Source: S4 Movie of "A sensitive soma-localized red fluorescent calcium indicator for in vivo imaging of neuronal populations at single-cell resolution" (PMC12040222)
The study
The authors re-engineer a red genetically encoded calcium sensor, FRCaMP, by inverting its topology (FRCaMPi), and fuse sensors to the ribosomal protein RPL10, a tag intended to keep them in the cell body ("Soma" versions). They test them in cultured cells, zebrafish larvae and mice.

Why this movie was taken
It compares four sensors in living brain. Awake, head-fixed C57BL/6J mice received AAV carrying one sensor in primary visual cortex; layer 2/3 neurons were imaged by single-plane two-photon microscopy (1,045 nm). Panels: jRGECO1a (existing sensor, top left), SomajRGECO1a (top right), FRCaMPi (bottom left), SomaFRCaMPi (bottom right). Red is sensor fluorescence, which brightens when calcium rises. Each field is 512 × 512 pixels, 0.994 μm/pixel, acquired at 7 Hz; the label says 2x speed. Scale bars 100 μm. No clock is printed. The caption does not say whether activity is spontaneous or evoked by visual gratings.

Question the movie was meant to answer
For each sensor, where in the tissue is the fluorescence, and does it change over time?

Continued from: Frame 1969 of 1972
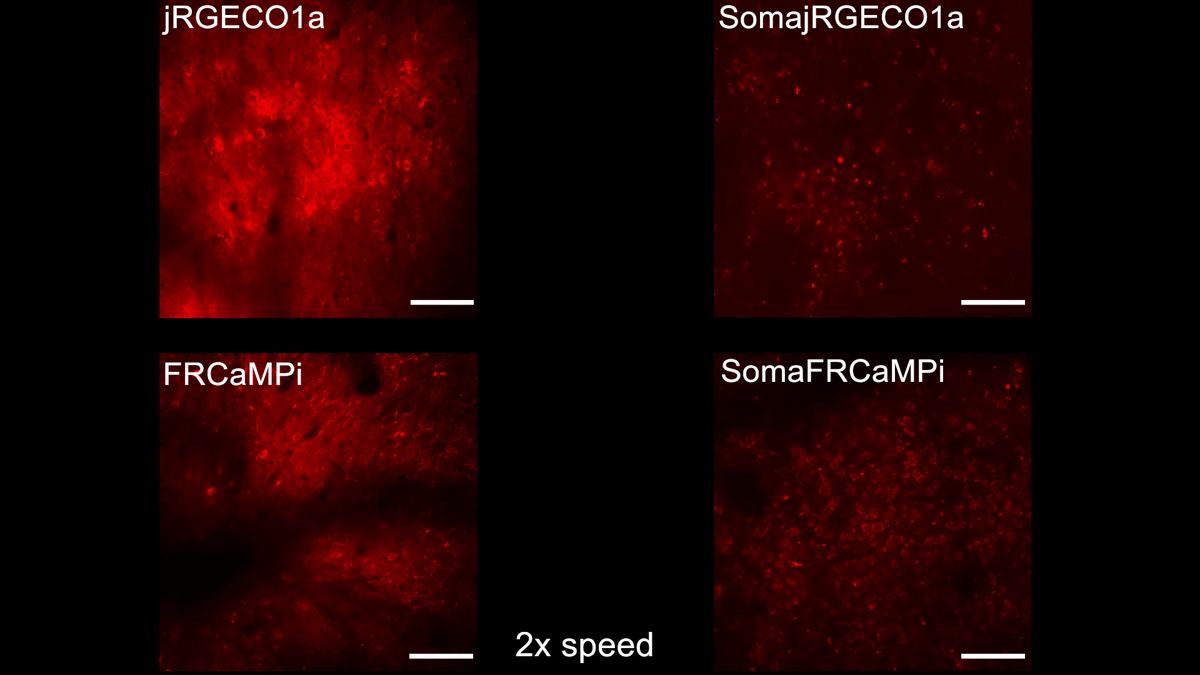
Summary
Layer 2/3 neurons admit calcium when they fire; the sensor binds it and brightens, then dims as pumps and exchangers clear it. Times assume one acquisition per frame at 7 Hz (about 282 s in total). In the jRGECO1a field, neuropil calcium rose and fell repeatedly: its largest surges, each about 10-15% of the field's brightness, came near 31, 67, 142 and 170 s and eased within seconds. A lower-left group of somata flared repeatedly on its own schedule. FRCaMPi neurons were the most visibly dynamic. Shared bouts brightened neuropil and somata near 15, 34, 45, 52, 134 and 168 s, strongest at 134 s, and between bouts different somata took turns, each active for seconds. SomaFRCaMPi neurons kept darker neuropil, and scattered somata flared for about a second throughout, less often after the first third; several times about a dozen flared together, with only a small rise between them. The field also dimmed steadily by about 12%. SomajRGECO1a spots barely changed.

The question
The movie answers where the sensors are clearly, and whether they change for three of the four. jRGECO1a and FRCaMPi fill neuropil as well as somata, whereas both RPL10 fusions leave neuropil dark, though not empty (frames 1 and 1969). SomaFRCaMPi marks many ringed somata; SomajRGECO1a marks mainly compact spots about 6 μm wide. FRCaMPi clearly changes in somata and neuropil (frames 365, 941, 1173), as does jRGECO1a (217, 473, 1189). SomaFRCaMPi changes cell by cell (425, 605, 1085, 1501, 1517): nearly half of some 290 followed sites showed at least one clear transient. By a similar size criterion SomajRGECO1a shows almost none, although video compression smooths its dim field and could hide small ones. Each sensor appears in one field, without known stimulus timing or matched expression and brightness, so the movie cannot rank sensitivity or show that the quieter neurons were silent.

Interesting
1. SomajRGECO1a labels compact, steady spots instead of rings. jRGECO1a itself collects in LAMP-1-positive puncta in mouse cortex, where responses are weaker (PMC4846379), and a ribosome-tethered green sensor gave small static spots in the first weeks after injection, then improved (PMC9899252). The fusion is not simply dead: in the same study's zebrafish movie its signal rises by more than a third at the same moments as jRGECO1a's, though the label gives it about ten times the light. Poor expression or aggregation in these cortical cells is therefore my guess. Co-staining for LAMP1, NeuN and RPL10, later imaging, and evoked spiking would test it.

2. FRCaMPi neuropil on either side of the vessel shadow usually moves together (correlation about 0.8 after removing slow drift), but sometimes one side leads or rises alone (below near 27 s, above near 153 s). In V1, neuropil activity is known to be coherent over at least 200 μm (PMC5519560), so the departures are the more informative part: local inputs may add to a common drive such as arousal. I am confident of the timing difference, less of its cause, since focus shifts may contribute. Multi-plane imaging with pupil, running and stimulus records would separate these.

3. SomaFRCaMPi somata become dimmer from frame 1 to 1969, with little recovery, and detected transients fall to about half their initial rate. The cells stay within about 1 μm sideways, so lateral drift is unlikely; the steady course suits bleaching, but axial drift, falling calcium or video compression could contribute. The dimming is fairly certain; its cause is open. A calcium-insensitive reference fluorophore, z-stacks before and after, and varied laser power would distinguish them.

